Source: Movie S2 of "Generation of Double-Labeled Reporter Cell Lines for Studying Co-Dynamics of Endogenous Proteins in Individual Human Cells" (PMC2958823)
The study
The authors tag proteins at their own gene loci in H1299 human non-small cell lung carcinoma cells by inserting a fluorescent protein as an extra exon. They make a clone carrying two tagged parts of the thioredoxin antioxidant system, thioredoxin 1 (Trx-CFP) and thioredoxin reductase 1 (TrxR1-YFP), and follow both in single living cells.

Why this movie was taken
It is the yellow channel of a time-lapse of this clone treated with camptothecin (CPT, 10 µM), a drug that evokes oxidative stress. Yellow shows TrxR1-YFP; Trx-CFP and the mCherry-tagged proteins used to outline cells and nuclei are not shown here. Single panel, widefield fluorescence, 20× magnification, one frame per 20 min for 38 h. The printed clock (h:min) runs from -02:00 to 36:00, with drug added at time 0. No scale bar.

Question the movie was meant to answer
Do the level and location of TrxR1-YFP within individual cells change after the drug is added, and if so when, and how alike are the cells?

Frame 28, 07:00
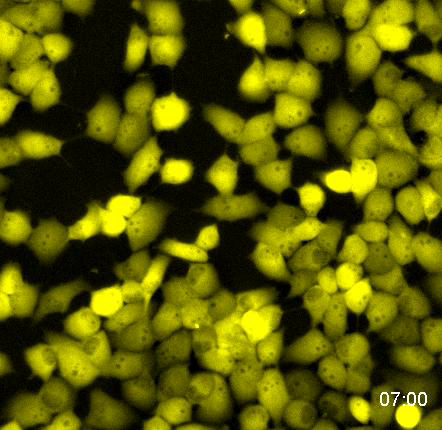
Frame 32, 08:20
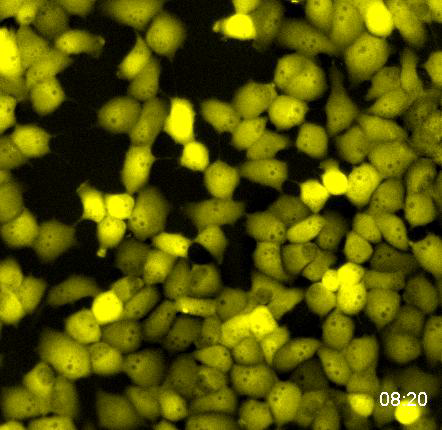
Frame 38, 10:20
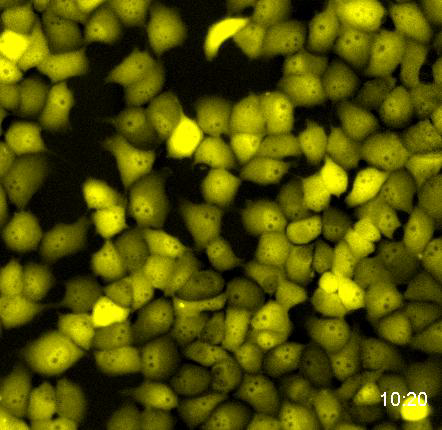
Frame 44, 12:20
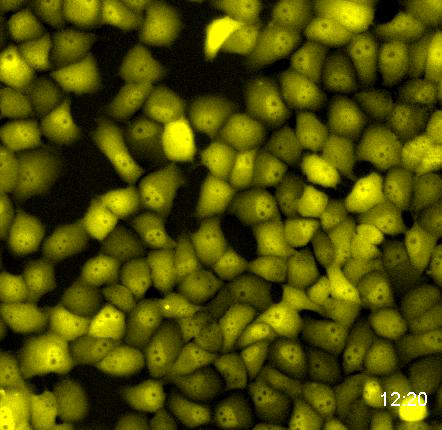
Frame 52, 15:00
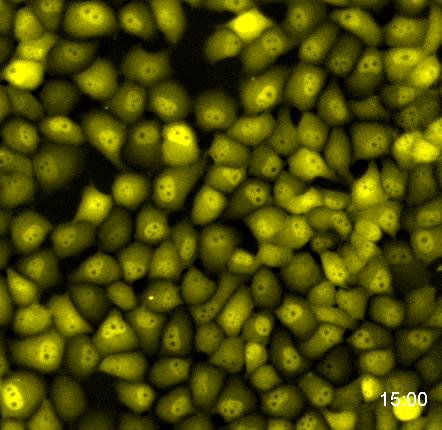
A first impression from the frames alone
The cytoplasm loses TrxR1 while the nucleus holds its signal, and its partner thioredoxin does not follow. The frames show TrxR1-YFP going from even to clearly nuclear, with darkening cytoplasm rather than a markedly brightening nucleus. Earlier measurements found steady nuclear signal, about 40% cytoplasmic loss and a nearly unchanged Trx-CFP ratio. Nuclear relocation itself answers the movie's question; the unexplained part is the form it takes. If transfer dominated, total enzyme per cell should be conserved and nuclear content should rise. A loss confined to the cytoplasm could leave a protected nuclear pool. Either way the reductase and its substrate change their relative distribution, so reducing power might fall in the cytoplasm. The mechanism and the consequence are inference.

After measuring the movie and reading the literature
Antioxidant enzyme thins in cytoplasm, stays in nucleus
Between about 7 and 19 hours after camptothecin, 76 of 81 followed lung cancer cells dim their thioredoxin reductase in the cytoplasm while typical nuclear brightness stays level, and its partner thioredoxin shifts the same way but less; the paper's own plots already contain these average curves.

Three needed tests cannot be run here: untreated cells, a way to tell import from breakdown, and redox sensors. Drug dependence, mechanism and consequence are therefore untested.

Thioredoxin reductase 1 (TrxR1) recharges thioredoxin. The first reader saw TrxR1 drain from the cytoplasm while the nucleus stayed bright and thioredoxin failed to follow. I outlined nuclei in the red movie and measured both proteins in the same 81 cells of this one field.

The picture is real. From 7 to 19 h, TrxR1 beside the nucleus falls to 0.58 of its value, in 76 of 81 cells, while median nuclear brightness is 0.95. Thioredoxin falls to 0.86 and 0.94. The nuclear/cytoplasmic ratio of TrxR1 relative to that of thioredoxin rises 1.5-fold, by more than 1.2-fold in 79 of 81 cells. It is flat before drug and for about three hours after. Cells that kept their area show it too, and background error does not remove it.

Two corrections. Nuclei enlarge by a fifth, so nuclear content rises about 11% (58 of 81 cells). And thioredoxin does follow, weakly: its nuclear fraction rises 13%, against 37% for TrxR1. Nuclear brightness also varies: only 53 of 81 cells stay within 20%.

Loss or transfer? At face value the cytoplasm loses 20% of the cell's starting signal and the nucleus gains 4%; the gain reaches half the drop in 10 of 61 cells. Modest corrections for overlying cytoplasm do not change this, the authors report under 3% bleaching, and YFP total does not decline at a constant rate. Against this, Cherry total falls as much as YFP over the window, and the YFP/Cherry ring ratio is unchanged; if the total fall is not real, transfer balances. In 15 of 61 cells both compartments fall, against a protected nucleus. The movie cannot decide. The paper's mock cells show a 1.2-fold nuclear TrxR1 rise with flat thioredoxin, so some divergence may not need the drug.

The paper already plots the averages. Figure S3 shows TrxR1 cytoplasm falling by about a third; Figure S4 shows enrichment of 2-fold against 1.5-fold, also stated in the text. Its Trx cytoplasm falls more than mine. The authors call the cytoplasmic fall slight and stress concert. PMC5341406 reports nuclear entry of both proteins under another drug. Left as new: a per-cell ratio and balance sheet, of modest interest.

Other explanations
1. Pure transfer with the total YFP fall not real. About 25%. For: Cherry total also x0.80, YFP/Cherry total 1.00, rescaled balance. Against: <3% bleaching stated; different time courses of YFP and Cherry; no gain-drop correlation; only 10 of 61 cells balance.
2. Cell flattening in widefield. Contributes; about 5% as whole cause. For: nuclear area x1.2; Cherry ring x0.58, Cherry N/ring x1.28; YFP ring over Cherry ring unchanged (x1.01), which goes against a TrxR1-specific cytoplasmic fall. Against: CFP in the same pixels x0.86 with double ratio >1 in 81/81; YFP N/ring over Cherry N/ring x1.28, >1 in 75/81; stable-area cells show it.
3. Saturation, background, focus, segmentation. About 3%. Checks argue against.
4. Time in culture rather than drug. Open for part of the effect. Mock cells in the paper show a 1.2-fold nuclear TrxR1 rise with Trx flat; CPT gives 1.95 and 1.78. No mock curve for cytoplasm or enrichment was found.
5. Tag artefact. Unlikely: an independent TrxR1-YFP clone matches and wild-type TrxR1 becomes nuclear by immunostaining.

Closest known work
PMC2958823 (source, opened): same cells and drug; plots cytoplasm, total, nucleus and enrichment for both proteins. Left as new: only the per-cell double ratio (>1.2 in 79/81) and the per-cell nuclear/cytoplasmic balance.
PMC5341406 (opened): TrxR and Trx enter the nucleus about 20 h after an HSP90 inhibitor in the same library; says the same occurred with CPT in Cohen et al. 2008 (not opened). Same direction; no comparison of cytoplasmic loss in the passages read.
PMC3869934 (abstract only): stress-driven nuclear Trx-1.
PMC3492413 (title and opening only): same library, untreated cells.
Six searches returned no paper on cytoplasm-selective TrxR1 loss after CPT.

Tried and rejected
Spreading as full cause: no correlation of double ratio with cell area. Background error: offsets do not remove it. Constant-rate bleaching of YFP: time course does not fit. Per-cell transfer test: no negative gain-drop correlation, but segmentation noise in cell outlines moves both terms, so it is weak evidence. Per-cell YFP total correlates with Cherry total (rho 0.89) and CFP total (rho 0.89), showing that outline error or growth shared by all channels dominates single-cell totals; medians and same-mask ratios are therefore safer. Cherry as thickness reference: not decisive, because it mixes a nuclear and a cytoplasmic protein and its total falls. A never-saturated filter left 9 cells and was not used. CFP frame 1 has a different display level.

